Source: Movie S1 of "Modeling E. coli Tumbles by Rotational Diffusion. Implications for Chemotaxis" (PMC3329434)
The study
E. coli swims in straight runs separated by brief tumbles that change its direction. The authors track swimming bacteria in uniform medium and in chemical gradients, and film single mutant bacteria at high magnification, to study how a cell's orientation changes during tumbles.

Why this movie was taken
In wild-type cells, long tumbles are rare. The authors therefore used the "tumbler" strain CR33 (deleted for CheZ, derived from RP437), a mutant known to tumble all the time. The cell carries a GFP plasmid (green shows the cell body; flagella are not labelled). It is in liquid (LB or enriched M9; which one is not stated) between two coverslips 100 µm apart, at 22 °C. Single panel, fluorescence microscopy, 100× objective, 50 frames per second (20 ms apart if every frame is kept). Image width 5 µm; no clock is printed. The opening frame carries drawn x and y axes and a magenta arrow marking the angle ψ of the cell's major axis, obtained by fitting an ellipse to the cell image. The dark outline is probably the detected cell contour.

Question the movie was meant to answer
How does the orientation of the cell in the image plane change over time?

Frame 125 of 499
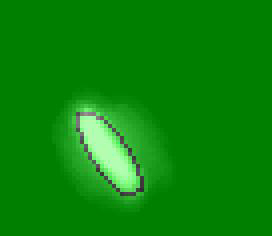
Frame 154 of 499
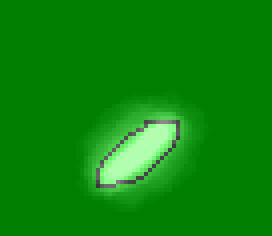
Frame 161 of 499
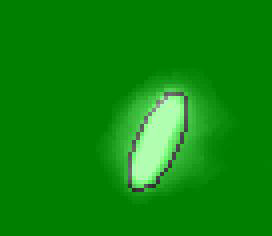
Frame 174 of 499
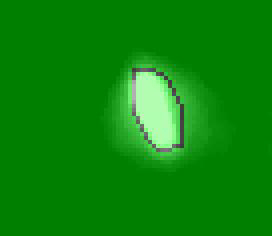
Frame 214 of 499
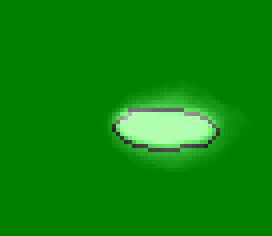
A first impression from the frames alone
Orientation in a prolonged tumble is persistent rotation for more than a second, not simple rotational diffusion. Seen: turns of about 290, just over 360 and about 390 degrees, each keeping mainly one sense, with poles traceable or probably traceable. The notes' thermal estimate is about 50 degrees for such times. Established: ordinary rotational diffusion, even with a raised coefficient, grows as the square root of time and keeps no preferred sense. Inference: if this holds generally, tumble angle would grow nearly in proportion to duration over normal tumble times, and an effective diffusion coefficient would depend on the lag used to fit it. One mutant cell cannot establish this.

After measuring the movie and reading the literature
A constantly tumbling bacterium turns steadily, not randomly
In the one film available, a single E. coli mutant that tumbles all the time made three steady turns of about 300 to 400 degrees, each lasting 1.5 to 2 seconds, with only about as much random jitter as heat would give, although its paper describes tumbling as random rotational diffusion.

The limits come first. This is one cell in one movie. No other CR33 cell, no cell with paralysed motors and no labelled flagella could be examined, so cause and generality are untested.

An E. coli cell lacking CheZ tumbles without pause. The source paper describes such tumbling as active rotational diffusion: many random kicks, no preferred sense. In this cell, three long turns do not fit that picture. They measure +295° in 1.50 s, -370° in 2.06 s and +395° in 1.94 s and are nearly straight in time (R² 0.98-0.99). A second, outline-free measurement gives +303, -369 and +371°. The cell stays elongated and never steps more than 15° per frame, so the poles can be followed, and the frames show it by eye. The turns fill 278 of 499 frames. The other three elongated stretches are shorter and turn only 20-72° net, and when the cell stands end-on the angle cannot be read.

Mean-square angle grows almost as the square of time. None of 1,200 simulated diffusing cells showed two such turns; a simulated rotor did in 64%. With the drift removed, the noise is about 0.13 rad²/s at all lags from 0.02 to 0.6 s. That is near my estimate of thermal motion and more than tenfold below the paper's 1.6-2.4 rad²/s. During these turns, the cell is best described as steady rotation plus Brownian noise.

A lopsided set of clockwise flagella is the likely motor, by inference. In two turns the centre circles with the body, far beyond random-walk and opposite-sense controls; in the third it does not.

Several observations argue against a general claim. The paper's averaged curve is nearly exponential, whereas this cell's own curve turns negative; simulated rotors fit an exponential less well than diffusion does. In Fig. 5B some of the 20 traces show long one-sense legs that the text does not mention, but others reverse often. The extension to normal tumbles is weaker still. At this rate a 0.14 s tumble would turn 24-28°, against an observed mean of 69°; wild-type data show no early plateau; and a hydrodynamic model puts most turning in rebundling.

The nearest paper is the source itself, which plots such traces but reads them as diffusion. What is left as new is the per-cell separation into drift and thermal-level noise. Two relevant papers could not be opened. Per-cell velocity correlation from the 20 traces of Fig. 5B would decide generality.

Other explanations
1. Isotropic rotational diffusion, thermal or enhanced. For: the paper's ensemble fit. Against: exponent 1.91 versus at most 1.33 at the 99th percentile, and 0 of 1,200 simulated cells with two such turns. Under 1% for this cell; still viable as a description of the population average.
2. Tracking, unwrapping or projection artefact. For: ψ jumps falsely when the cell is end-on. Against: the turns avoid those frames, steps are at most 15°, a second method agrees, and turning is visible by eye. About 1%.
3. Fluid flow or vortex. For: no second particle to exclude it. Against: both senses occur, and the paper says cells were filmed approximately mid-chamber. About 5%.
4. Wall circling, tethering, or sticking to unseen debris. For: the orbit in two turns. Against: mid-chamber filming, end-on passages, both senses, centroid wander 0.86 µm² in 2 s. About 5%; debris cannot be excluded.
5. Slow inverse swimming in tight circles by a clockwise bundle. A form of the favoured explanation. For: the orbit in turns 1 and 2. Against: no orbit detected in turn 3. Not separable without labelled flagella.
6. An atypical or showpiece cell. Affects generality only. Plausible: filmed for 10 s, against at most about 3.3 s in Fig. 5B.

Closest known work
Nearest: PMC3329434 (source, opened): same experiment; treats tumbling as diffusion and plots traces without noting persistence. What is left as new: a per-cell measurement, in one cell, that long turns are steady drift plus thermal-level noise, so its fitted diffusion coefficient depends on lag.
PMC8291660 (passages opened): deterministic tumble model. Same: torque-driven turning, thermal diffusion negligible. Differs: 0.1 s tumbles; most of the direction change comes in bundling, independent of tumble duration. This speaks against the wild-type extension.
PMC12173490 (passages opened): simulated tumbles; angle depends on number and placement of reversed flagella; no second-long rotation in the passages read.
PMC2841612 (passages opened): tumble angle set by number of clockwise motors.
PMC5293273 (passages opened): tumble statistics from direction of motion, not body orientation.
PMC8390861 (passages opened): Salmonella turn angles, not rotation within a tumble.
PMC1855780 and PMC4982932, recalled as relevant, are not in the open collection and remain unchecked.

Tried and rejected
- Constant 3D speed through the whole record: stretch medians range 105-189°/s, length calibration depends on focus, and gaps between end-on passages range 0.86-2.72 s. Rejected.
- Body-fixed orbit in every turn: holds in 2 of 3; turn 3 is no better than a random walk. Narrowed.
- Ensemble exponential as a pure projection effect of steady rotors: fails.
- Steady turns in all elongated stretches: 3 of 6 only.
- First null had a weaker joint test; replaced by a check with a rotor positive control. That control's median exponent at 0.1-0.4 s (1.68) is below the data (1.91), so the model is not an exact match.
- A longer script returned nothing; its intensity-weighted check was rerun in a check.
- Fig. 5B and 5C could not be digitised in the sandbox; read by eye.

